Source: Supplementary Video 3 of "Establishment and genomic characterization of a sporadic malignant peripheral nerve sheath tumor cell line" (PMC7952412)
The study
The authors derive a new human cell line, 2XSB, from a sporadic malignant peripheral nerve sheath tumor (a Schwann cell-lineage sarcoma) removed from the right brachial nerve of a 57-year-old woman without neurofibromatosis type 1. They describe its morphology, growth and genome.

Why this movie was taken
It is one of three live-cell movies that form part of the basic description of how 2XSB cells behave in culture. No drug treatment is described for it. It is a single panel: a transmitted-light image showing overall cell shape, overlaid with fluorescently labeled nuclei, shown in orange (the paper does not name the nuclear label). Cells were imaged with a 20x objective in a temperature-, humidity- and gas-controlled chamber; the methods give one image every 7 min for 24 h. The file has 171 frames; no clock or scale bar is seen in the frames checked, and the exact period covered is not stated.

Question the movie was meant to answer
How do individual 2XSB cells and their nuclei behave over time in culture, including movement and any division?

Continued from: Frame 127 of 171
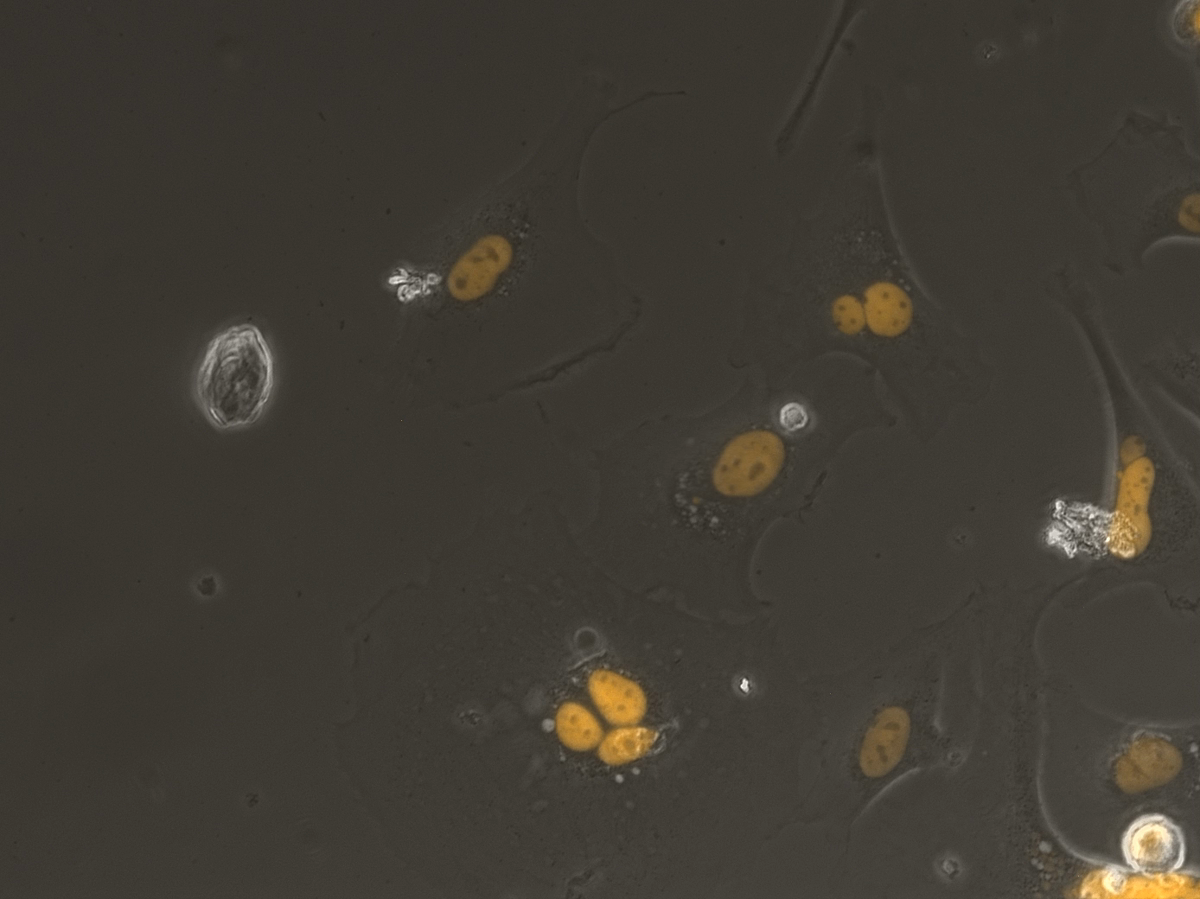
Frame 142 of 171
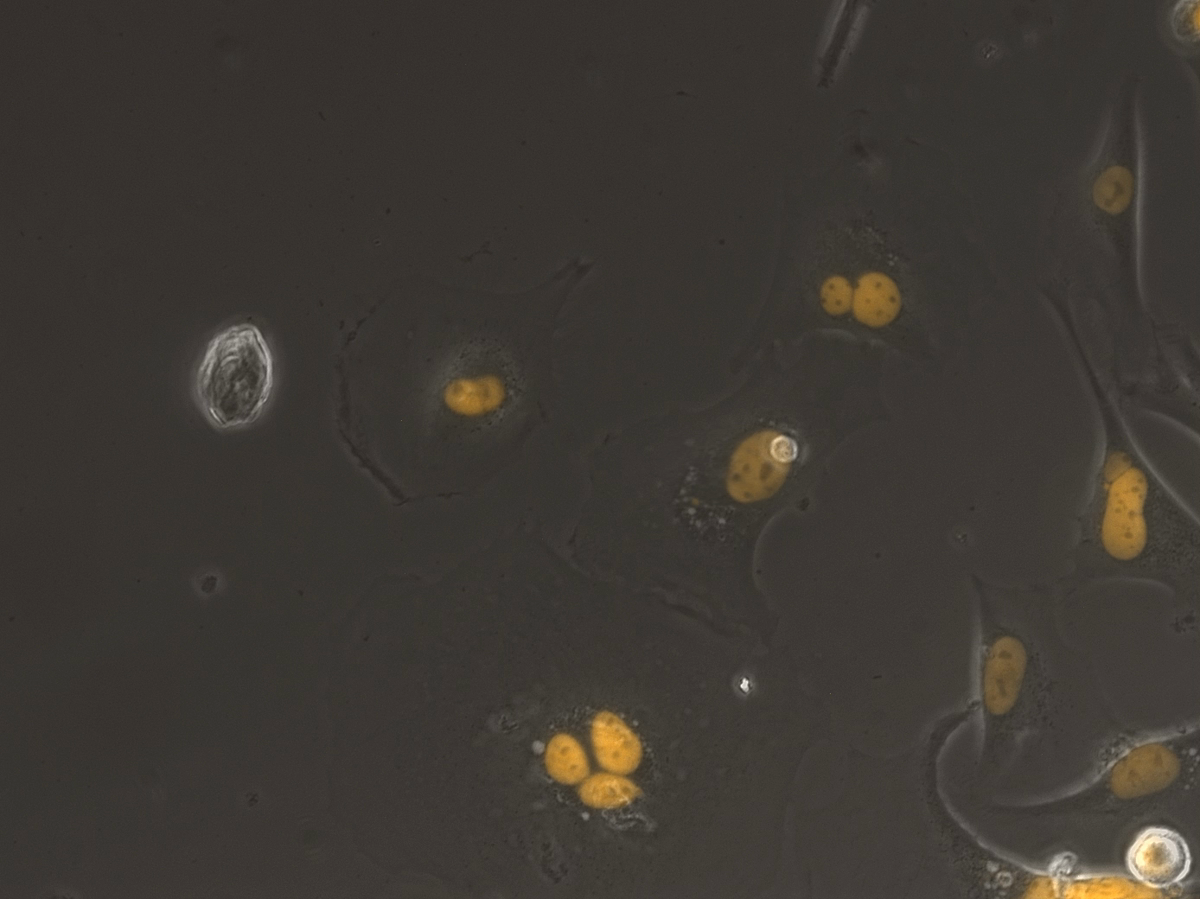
The isolated cell makes its clearest move yet. Its upper lamella withdraws as its bilobed nucleus travels downward, slowly until about frame 138 and then quickly by frame 142, while a broad lamella ruffles on its outer side. The nucleus also looks more compact, and a halo surrounds the cell body. Release of the upper attachments, followed by contraction and thickening, probably explains this; early mitotic rounding is possible, but the lamella remains spread and no chromosomes are resolved.

The refractile clump beside this cell breaks loose at frame 128 and drifts out of view, as does the one over the newcomer, so both were only loosely held debris. The first clump had moved in only once the lamella touched it, so transport by the cell remains plausible, but it is weaker evidence for retrograde flow than the particle on the largest cell.

The oval-nucleated cell migrates toward the dim-nucleated cell, fastest around frames 132 to 137, narrowing behind a tense rear edge and slowing where they meet. The largest cell's nuclei rotate about 20 degrees further clockwise and shift downward together. The phase-bright cell remains round, and no division appears.

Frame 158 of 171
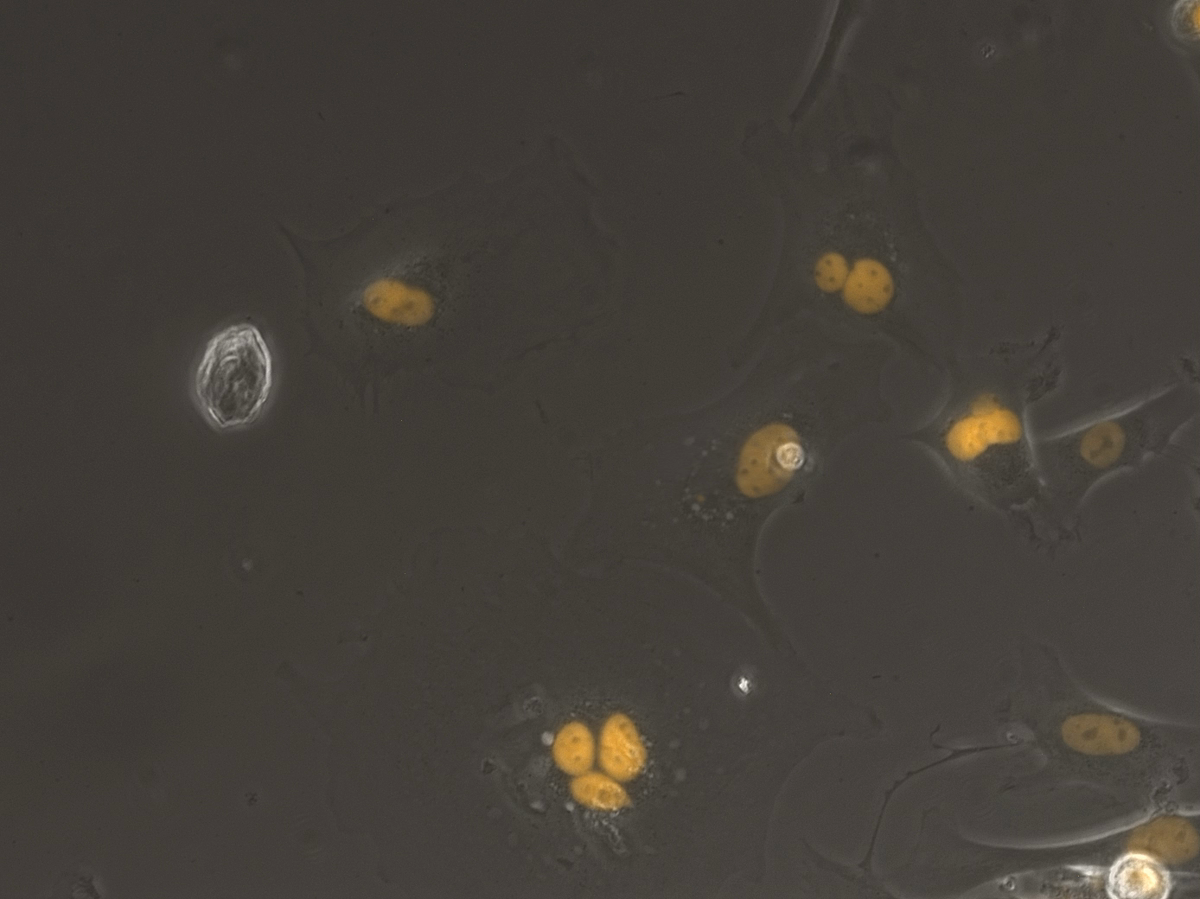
The isolated cell finally translocates, and it was not entering mitosis. By frame 147 it has contracted into a bright-edged spindle, but it flattens again by frame 150 with its bilobed nucleus intact and interphase-like. The nucleus then moves upward while the new lamella spreads widely. Detachment, contraction and respreading probably let it break old adhesions and change direction.

The newcomer leaves the gap and moves toward the central cell. A ruffled lamella forms ahead of it from about frame 145, its long process thins to a trailing strand, and its nucleus bends into a crescent with the satellite body still attached or adjacent. Meanwhile a small, dim-nucleated cell comes down from above at about half its nuclear length per frame, the fastest sustained travel here, behind a tapered rear. By frame 158 it has slowed and turned toward the newcomer's flank.

The oval-nucleated cell retreats, its nucleus turning from upright to horizontal, and leaves a branched dark strand, probably retraction fibers. The giant cell passes out of view without dividing further. The largest cell's nuclei keep turning slightly clockwise, and the phase-bright cell stays round.

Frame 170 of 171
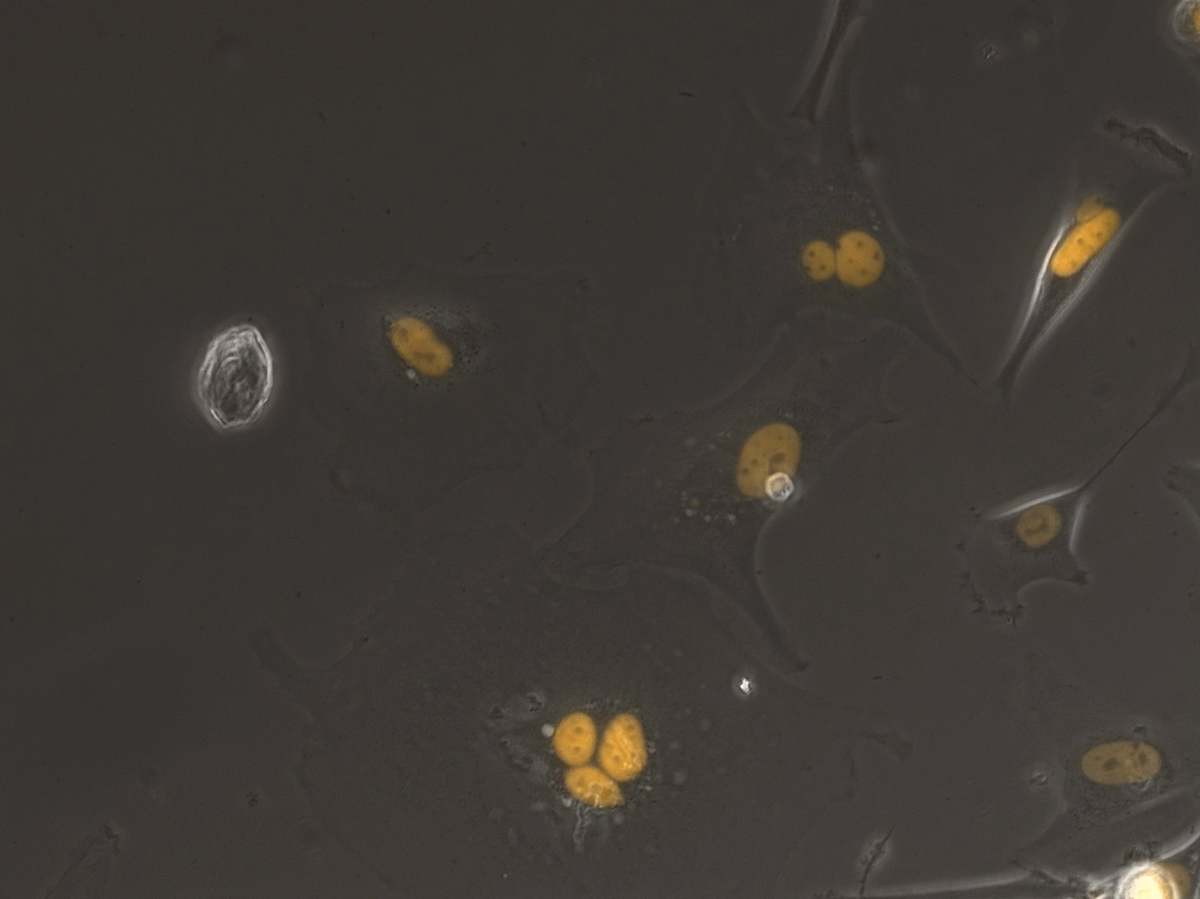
The newcomer and the small dim-nucleated cell touch, slide past each other and separate in nearly opposite directions. Their nuclei come within about one newcomer nuclear length at frames 160 and 161. At the contact the newcomer turns from its leftward course and builds a ruffled front on its far side. The small cell keeps descending, with its ruffles shifted to its lower margin and its rear drawn into a long, thin tail. Contact inhibition of locomotion, in which cells change direction on contact and which malignant cells often show weakly (PMC2927909), may help explain the newcomer's turn. But the newcomer was already moving upward and the small cell downward, so much of the separation is simple passing. As the newcomer becomes a tense, tapered spindle, its crescent nucleus straightens into a rod with the satellite body still alongside, again linking nuclear shape to cell tension.

The isolated cell ruffles on shifting sides, and its nucleus tilts and moves downward after about frame 164 as ruffles dominate below, so its latest upward move was not sustained. The largest cell's three nuclei turn only about 10 degrees more. Abnormal nuclei persist, and I see no clear division here.

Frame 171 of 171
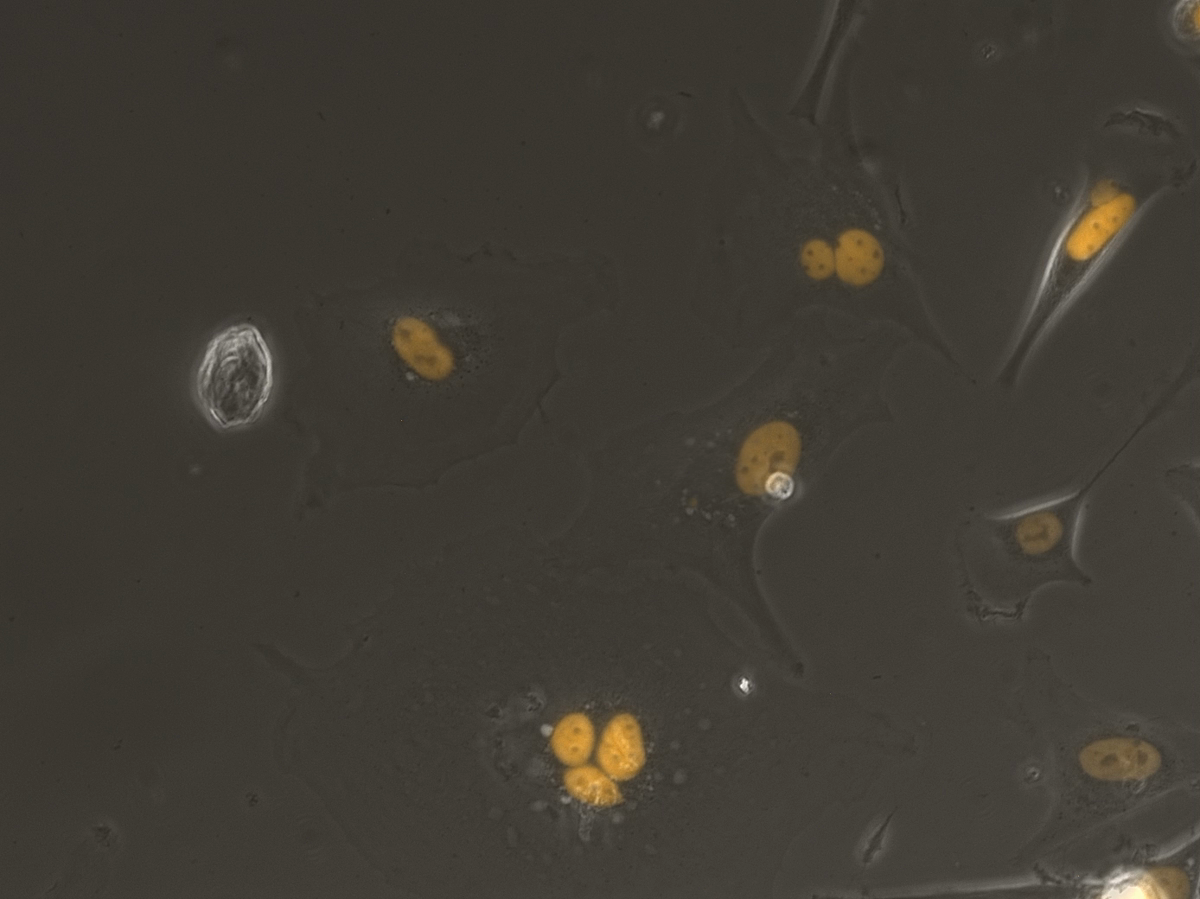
The newcomer and the small dim-nucleated cell keep moving apart, each toward its own ruffled front. The newcomer's rod-shaped nucleus moves forward by roughly a fifth of its length, with the satellite body still at its side, while the tip of its tapered rear barely shifts. Its nucleus is therefore moving ahead of rear release, probably pulled or pushed by actomyosin as the front holds its grip. The small cell's nucleus edges the opposite way, and its long tail stays anchored. One more step in the same directions shows that both fronts persist, but cannot tell contact-triggered turning from simple passing.

The isolated cell ruffles along its lower and far margins while its nucleus stays nearly still, so protrusion again fails to become transport. The central pair and the largest cell's three nuclei are essentially unchanged.

The movie ends with abnormal nuclei intact in motile, interphase-like cells. Because no chromosome segregation was clearly seen, how these nuclei arose remains inference.

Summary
These 2XSB sarcoma cells grip the substrate through thin, ruffling lamellae. Actin protrusion explores, while contraction and rear release occasionally turn exploration into travel. Times assume 7 min per frame.

A giant rounded cell with intense nuclear label blebs by frame 9 (about 1 h). It then partitions into at least three unequal labeled parts (frames 10 to 21, 1.2 to 2.5 h), and the largest respreads with a many-lobed nucleus by frame 25 (2.9 h). Several small bodies with only specks of label appear beside it and repeatedly round and spread on their own.

Ruffles circulate clockwise around the isolated cell for much of frames 9 to 65 (1 to 7.5 h), barely moving it. It polarizes by frame 83 (9.6 h), then contracts, respreads and relocates at frames 139 to 158 (16 to 18 h). The newcomer alternates between tense spindle and flattened shapes, its nucleus bending and straightening accordingly. It meets a smaller cell near frame 160 (18.6 h), and the two slide past and move apart. The largest cell keeps three nuclei throughout, which turn together through nearly one full clockwise circle, while its big vacuoles disappear.

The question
The movie answers this partly. It shows movement and nuclear behavior clearly: cells ruffle, reverse often and translocate in bursts (frames 71 to 105, 139 to 161, 142 to 171). Nuclei turn, bend and shift with their cells. Three nuclei persist in the largest cell, and an unequal pair persists in the central cell's upper neighbor. The central cell has one large oval nucleus, and the isolated cell's apparent pair becomes one bilobed nucleus with only a shallow waist.

Division is answered less well. The giant cell's rounding, blebbing, labeled neck and respreading parts resemble the clear divisions in the study's other two movies, so an abnormal, probably multipolar division is the best reading. Chromosome segregation is not resolved and clump dispersal is not excluded. No clear two-way division appears here. A phase-bright, moderately labeled round cell beside the giant cell stays undivided for over 100 frames. Dividing cells in the other movies stay round for only about 4 to 10 frames, so it is not in ordinary mitosis.

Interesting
First, ruffles circle the isolated cell, roughly once every 40 to 60 min, before it polarizes. This could be an excitable actin wave delaying stable front formation. Circulation is fairly certain, the mechanism is not. Imaging an actin reporter every 30 s, with and without Rac or Arp2/3 inhibition, would test it.

Second, the giant cell recovers from violent blebbing and respreads with a many-lobed nucleus, while smaller labeled portions separate. It could be a polyploid cell exiting a multipolar mitosis and shedding small progeny. I am confident that it partitions and respreads, but unsure that chromosomes segregated. Imaging labeled chromatin, membrane and tubulin in three dimensions from before rounding, then following the progeny, would help.

Third, the largest cell's nuclei and the granules around them rotate clockwise by about 340 degrees, at about 2.4 degrees per frame until frame 105 and then about half as fast. The turning is certain; microtubule motors or actin flow could drive it. Nocodazole, dynein inhibition and myosin inhibition would separate these.

Fourth, the newcomer's satellite body stays with its folding nucleus for over 100 frames. It could be a persistent micronucleus or a tethered lobe; I am moderately sure it is nuclear. Lamin and DNA staining with confocal sections would separate these, and cGAS staining would test for envelope rupture.

